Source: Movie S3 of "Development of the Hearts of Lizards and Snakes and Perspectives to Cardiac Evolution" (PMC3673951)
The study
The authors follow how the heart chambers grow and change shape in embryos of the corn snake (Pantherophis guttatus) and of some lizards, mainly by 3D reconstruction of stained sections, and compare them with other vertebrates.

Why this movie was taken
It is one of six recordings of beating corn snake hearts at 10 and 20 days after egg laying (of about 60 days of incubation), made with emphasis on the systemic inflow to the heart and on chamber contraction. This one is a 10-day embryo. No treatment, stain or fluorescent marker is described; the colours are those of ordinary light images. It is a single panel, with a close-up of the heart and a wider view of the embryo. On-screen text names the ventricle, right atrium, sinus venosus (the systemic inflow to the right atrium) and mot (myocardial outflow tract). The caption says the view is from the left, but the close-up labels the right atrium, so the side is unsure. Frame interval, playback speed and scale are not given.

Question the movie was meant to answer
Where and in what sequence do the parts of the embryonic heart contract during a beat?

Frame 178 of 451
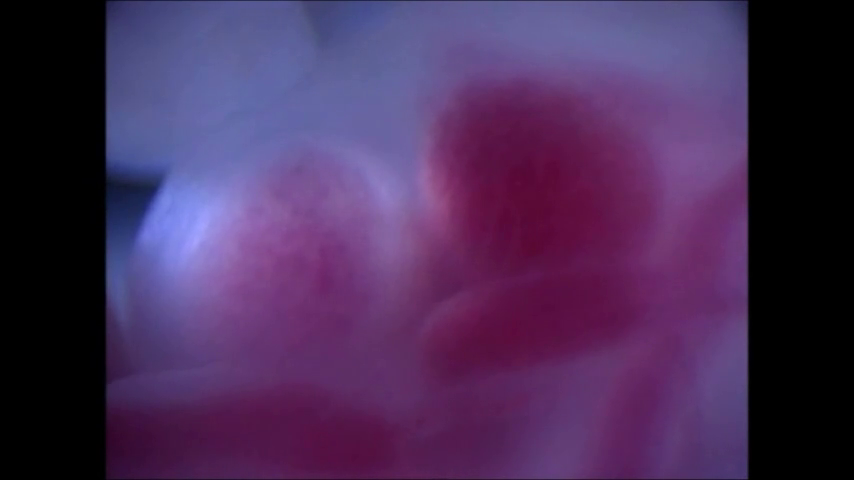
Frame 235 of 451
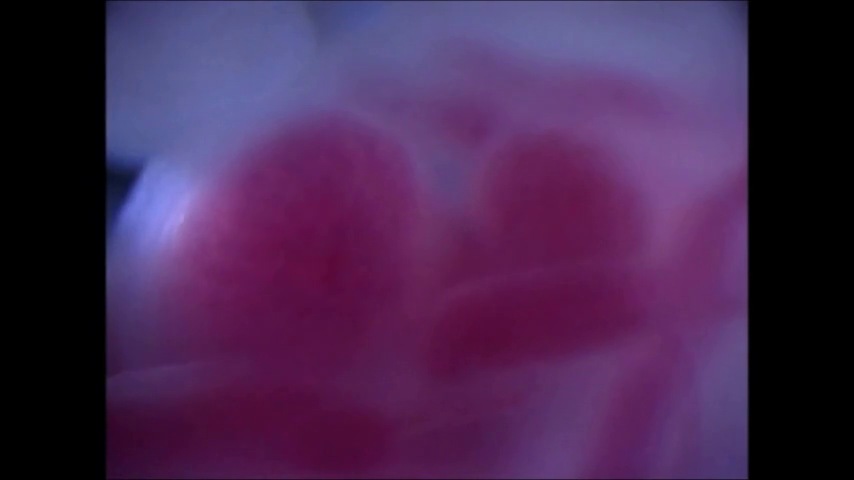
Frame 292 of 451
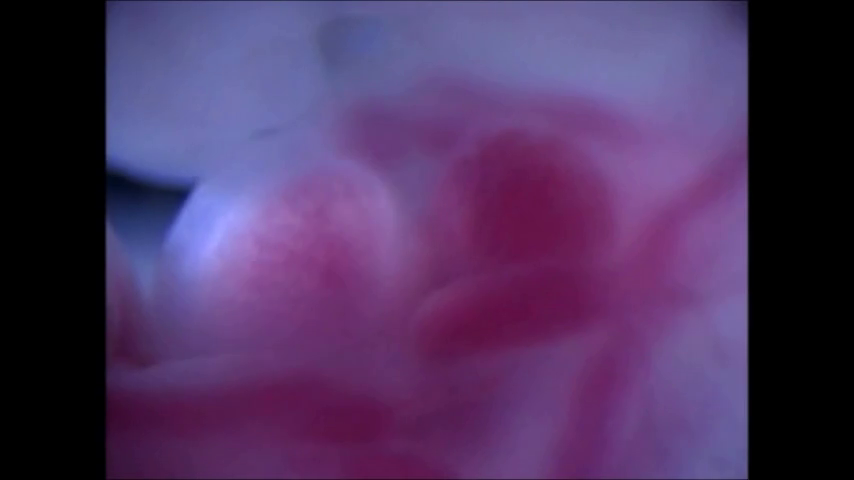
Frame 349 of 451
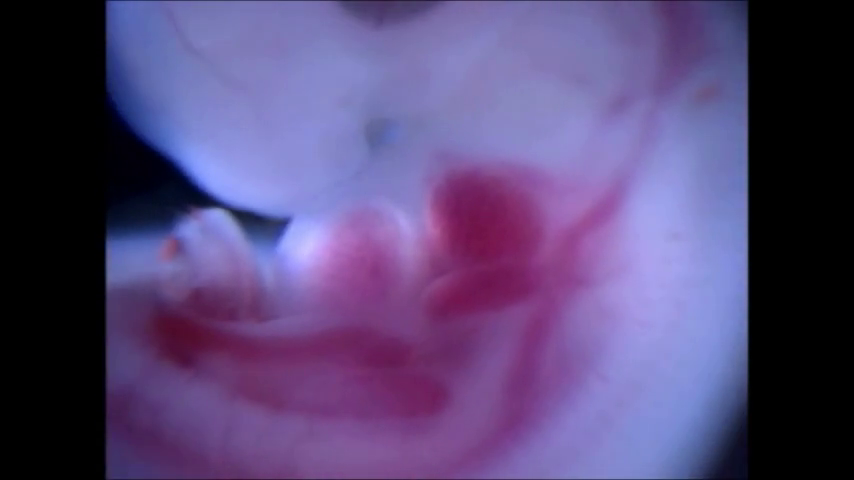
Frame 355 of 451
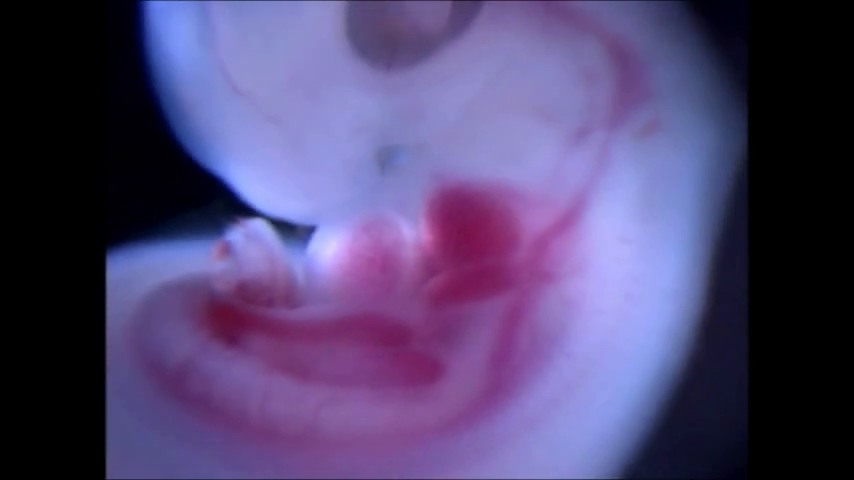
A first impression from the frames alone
A crease forms in the tissue over the heart once per beat, after the ventricle ejects, and fades as the atrium refills. Frames: a short dark crease lies over the emptied ventricle at 168, 206, 292, 296 and 335. It is longer and thinner at 219 and 258, barely visible at 178 and 348-349, and absent or nearly so at 181, 271 and 309. It is absent at 193, 232, 235, 245, 283 and 322, when the ventricle is full, filling or only part-way through ejection. Taking the ventricle as full near 193 and using the roughly 44-frame beat, the crease first shows about 10 frames after fullness, lengthens by about 20 and is lost by about 30. The notes do not mention it. Inference: the thin wall over the pericardial cavity buckles inward when the ventricle loses volume faster than the atrium regains it, then smooths as the atrium fills. The crease would then be a natural sign of a brief pressure drop in the pericardium, which could help draw venous blood into the atrium. A skin fold pulled mechanically by the moving heart, or a shadow or refraction edge, could look the same.

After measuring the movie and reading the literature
Dark line under embryo's head tracks heartbeat
In one 10-day corn snake embryo a short dark line under the head appeared in all five beats that could be judged, as the ventricle emptied, and faded as the atrium refilled; it is probably the cleft between head and heart bulge gaping slightly, but a second recording failed to show the same timing.

What failed comes first. The timing of the line was not reproduced: in Movie S2, the one companion where it could be measured, the slit under the head has no consistent relation to ventricular emptying (r = -0.04 and -0.13), and one opening comes as the ventricle fills. Handling moves that embryo, so this is a failed replication and not a clean refutation. Pressure, lighting and an opened pericardium cannot be tested on these files.

In Movie S3 itself the observation stands. A short dark line forms under the head in 3 of 3 measured beats and in 2 of 2 later beats judged by eye, in one movie of a 10-day embryo. Contrast rises from about 2-3 to 12-13 grey levels while a control box stays at about 1-2. The period is 43 frames against 44 for the heart. The line begins late in ejection, peaks about three frames after the ventricle is palest, and goes while the ventricle is still pale and the atrium still filling. Duplicate frames and zoom do not explain it.

I read it as the cleft between the head and the soft wall over the pericardium. It continues the black notch between them. The same place holds an open dark slit in S1 and S2, and in one closing event in S2 a detached fleck is left at the inner end. That is resemblance, not proof. A true fold of the wall remains possible: the sac edge stays retracted after the line has gone, so retraction of the edge alone is not enough.

Net heart volume may set the timing. Predicting each beat from the other two, ventricle and atrium colour together reach r = 0.81, the ventricle alone 0.69. This rests on three beats and on colour as a stand-in for volume. Seen: a line, its phase and a moving sac edge. Inferred: a cleft, and volume as its cause. Untested: a pressure drop and any help to atrial filling.

The source passages read use the movies for chamber sequence only; Figures 2, 4 and Table 1 show no beating heart. The nearest work opened, PMC7380006, shows that total heart volume in humans falls in systole and is least about 8% of the cycle before ejection ends; the crease peaks slightly later than that would predict. What is left as new is a small outside sign in one embryo, probably a passive effect of a soft sac resting against a head.

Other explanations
(1) The wall over the pericardium folds inward (first reader): about 20%. For: right phase, local and transient, and it fades while the sac edge is still retracted, which fits a local change of wall shape. Against: the line follows the head-sac boundary; no dimple seen by eye in S1, where the head is lifted away, but S1 was not measurable. A pressure drop is untested. (2) Shadow, refraction or focus change from the moving heart: about 10%. For: brightness changes with the beat and lighting was not varied. Against: thin, sharp, fixed site; flat control box. (3) Pull on the skin by head or body movement: about 3%; 5 of 5 beats argue against it in S3, but handling does dominate S2. (4) Vessel or video fault: about 2%; neutral darkening, fixed period.

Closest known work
Nearest, opened by keyword: PMC7380006, MRI in adult humans. Total heart volume inside the pericardium varies about 7% over the beat and is least about 78 ms (8% of the cycle) before ejection ends, because inflow and outflow are out of phase. Same idea: sac content falls in ejection and recovers with atrial filling. Differs: human, volumes measured, no outside sign; the crease peaks about 3 frames (7% of the cycle) after the ventricle is palest, a mismatch in timing. PMC5532247 (opened by keyword): reptile sinus venosus aids atrial filling; passages returned mention no pericardial wall motion. PMC3673951: source, opened. Left as new: only an outside line locked to the beat in one snake embryo. Other searches found no such report.

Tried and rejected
S2 slit: head-registered and fixed-box darkness both vary strongly with handling and drift. Detrended correlation with ventricular paleness is -0.04 (151-293), -0.13 (298-451) and -0.03 overall; shifted correlations reach at most 0.33 in the positive direction and -0.48 in the negative, with no shared lag. A faint line returns with the empty ventricle at 308-314, but 374-380 opens in the opposite phase. S1: outline and gap area dominated by drift, no claim either way. S3 after about 352: too small. 20-day movies: heart clear of the head, not a proper control. Sac edge alone, notch area and single chamber signals explain the crease less well than two chambers together.

